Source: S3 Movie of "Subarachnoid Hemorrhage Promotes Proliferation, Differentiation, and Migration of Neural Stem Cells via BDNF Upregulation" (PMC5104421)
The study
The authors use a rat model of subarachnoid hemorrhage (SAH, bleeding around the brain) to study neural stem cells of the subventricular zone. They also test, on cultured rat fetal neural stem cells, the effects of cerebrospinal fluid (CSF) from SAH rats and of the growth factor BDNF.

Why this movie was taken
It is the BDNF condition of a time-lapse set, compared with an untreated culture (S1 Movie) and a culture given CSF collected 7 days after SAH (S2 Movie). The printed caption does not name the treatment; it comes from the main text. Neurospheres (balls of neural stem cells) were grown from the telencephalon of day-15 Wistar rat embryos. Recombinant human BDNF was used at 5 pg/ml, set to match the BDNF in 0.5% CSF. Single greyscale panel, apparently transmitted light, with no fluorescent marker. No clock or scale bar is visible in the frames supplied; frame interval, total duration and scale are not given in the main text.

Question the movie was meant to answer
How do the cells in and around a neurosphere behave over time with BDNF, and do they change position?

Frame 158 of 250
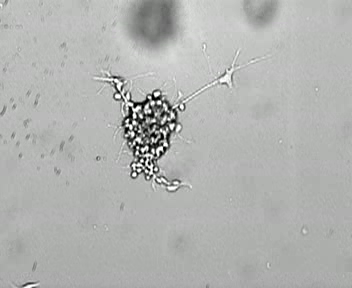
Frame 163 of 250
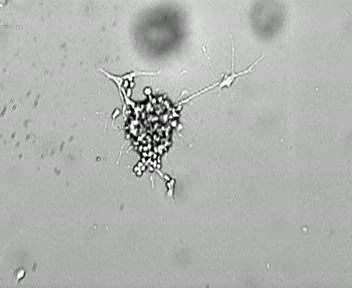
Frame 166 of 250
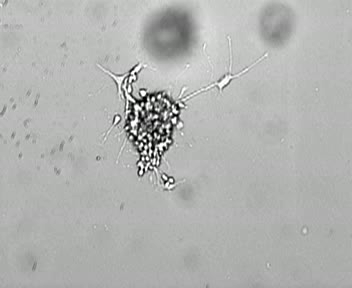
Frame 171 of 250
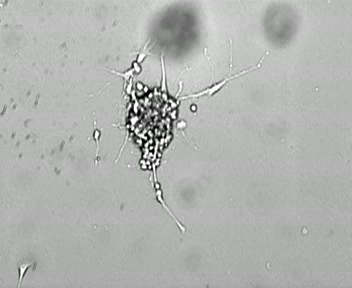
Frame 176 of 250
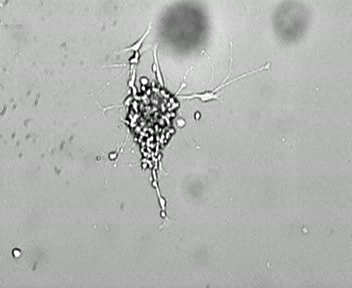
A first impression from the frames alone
The sphere moves while two outgrowths point the same way and stops when they swing or withdraw. Seen: the sphere body shifts toward the upper rim between about frames 158 and 186, while the follower chain and the tapered process both extend that way. It then nearly stops. The plateau begins about when the chain swings sideways (frames 186 to 193) and the tapered process disappears (by frame 198). Around frames 198 to 208 the sphere's outline also seems to shift slightly, by about a tenth of its width, toward the side the chain now points to. By then long outgrowths leave on three widely separated sides. Inference: a few chains may tow the aggregate, and opposed chains may balance and hold it. The notes link the start of this step to these outgrowths, but not its end or the possible change of heading. Weakness: the sideways shift is near the measurement limit, and the pale body on the right flank does not share it.

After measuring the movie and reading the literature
A brain stem-cell ball moves, then stops
One ball of rat neural stem cells crept a quarter of its width across the dish in about three hours and stopped about when its leading arms began to swing and shrink, but in the rest of the movie and in four other balls the direction of the arms did not reliably predict movement.

Two tests that would show towing, cutting a chain and measuring traction, cannot be run on this file. Two that could be run went against a general rule: over the whole movie the sphere's velocity matches its outgrowth direction no better than shifted controls, and of two times when the upward outgrowth collapsed, only one was followed by a stop.

What is seen is solid. Between about frames 153 and 184 the sphere moved upward by roughly 18 pixels, a quarter of its diameter, then halted. Its texture moved in all five zones measured, while fixed marks and an isolated round body stayed put. At 15 minutes per image the step lasted about three hours.

The upper chain began to swing around the halt, from 114 degrees at frame 180 to 121 at 185 and 150 by 202, mostly after the ball was still. The tapered process remained at frame 197, so its disappearance, over an hour late, cannot be the trigger. The sideways shift is about 4% of the width and reversed; the tenth seen in the outline is partly the widening chain root.

The cause is untested. In favour of towing, the summed outgrowths pointed up during the step and collapsed at its end, 11 of 19 moving windows in five spheres were aligned with net outgrowth, and one of two CSF-treated spheres moved 39 pixels in an alignment that beat shifted controls. Against it, strong net outgrowth came with aligned movement in only 8 of 35 windows, 3 of 9 in this sphere. Before the step the outgrowths pointed up for about 60 frames without upward motion, and at the start the sphere rose 6 pixels with little outgrowth. The balance idea is weaker still: a lower chain, omitted by the first reader, was longest during the upward move and had shortened by the stop. Changing adhesion beneath the sphere is an equally serious account. Two untreated spheres barely moved once field drift was removed, but single movies cannot show a treatment effect.

The paper's passages and all seven figures on culture or CSF report no sphere movement. The nearest opened paper models neural clusters moved by the vector sum of neurite tensions against adhesion; motile enteric neurospheres and tension-coupled rat neurons are also known. What remains new is one timed step-and-stop, with its cause open.

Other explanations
(1) Changing basal adhesion, or crawling of cells under the sphere, outgrowth direction coincidental or a consequence: about 40%. For: early rise with little outgrowth and long pause under upward outgrowth; 1 of 2 collapses without a stop. Against: close match of ramp end and net-vector collapse in this event. Base not visible, untested. (2) Opposed chains balance and hold the sphere: under 10% as cause of the stop. For: outgrowths on three sides after f198. Against: the downward chain was longest during upward motion and shortened at the stop. (3) Lower chain or foot pushes: under 10%. Its extension and shortening match the move and stop in time; thin chains are poor struts (inference). (4) Drift, flow or segmentation artefact for the step: under 3%. (5) The chain swing is partly geometric, since its angle is taken from the moving centre; but most occurs after the body is still.

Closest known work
Nearest opened: PMC3904852 (passages), locust neuron clusters, with a force diagram in which a cluster is pulled along the vector sum of neurite tensions when this exceeds substrate adhesion, then reaches a new equilibrium. Same: the proposed mechanism. Differs: neurites link clusters to each other, over days. PMC10557225 (passages): mouse enteric neurospheres and ganglia are motile, move along neurite bundles and fuse. Same: whole-sphere movement. Differs: enteric; no outgrowth vector or stop in passages read. PMC3222678 (passages): rat hippocampal neurons on Matrigel-coated monolayers, tension along fasciculated neurites proposed to drag neighbours. Differs: patterned circuits. Search results only, not opened: PMC7192581 (spheroid forces), PMC10760762 (leader-cell traction), PMC6264301 (BDNF/EGF and migration). Left as new: only one timed step-and-stop of a free-standing telencephalic sphere beside free-ended chains, cause untested.

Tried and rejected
First outline mask merged with the out-of-focus blob (f171); replaced by fine-texture masks at four settings. Raw S1 correlations (0.62, 0.54) looked like support but were field drift: corrected cosines 0.06 and 0.23, p 0.10 and 0.12. Post-f152 shift p not relied on: window chosen after seeing the event, about 14 shifts. S2b cosine 0.24, p 0.0 not counted: 9 px net and a late tracking jump in the plot. Centroid dip at f205-210 is mask growth over the foot (bottom edge 155 to 169). Positive control: an artificial (1,-2) px shift was recovered exactly by the texture method. My earlier "partly supported" was lowered after the window and collapse counts. The net-outgrowth measure weights visible process length by direction; it is not force and changes with the detection threshold, which was not varied.

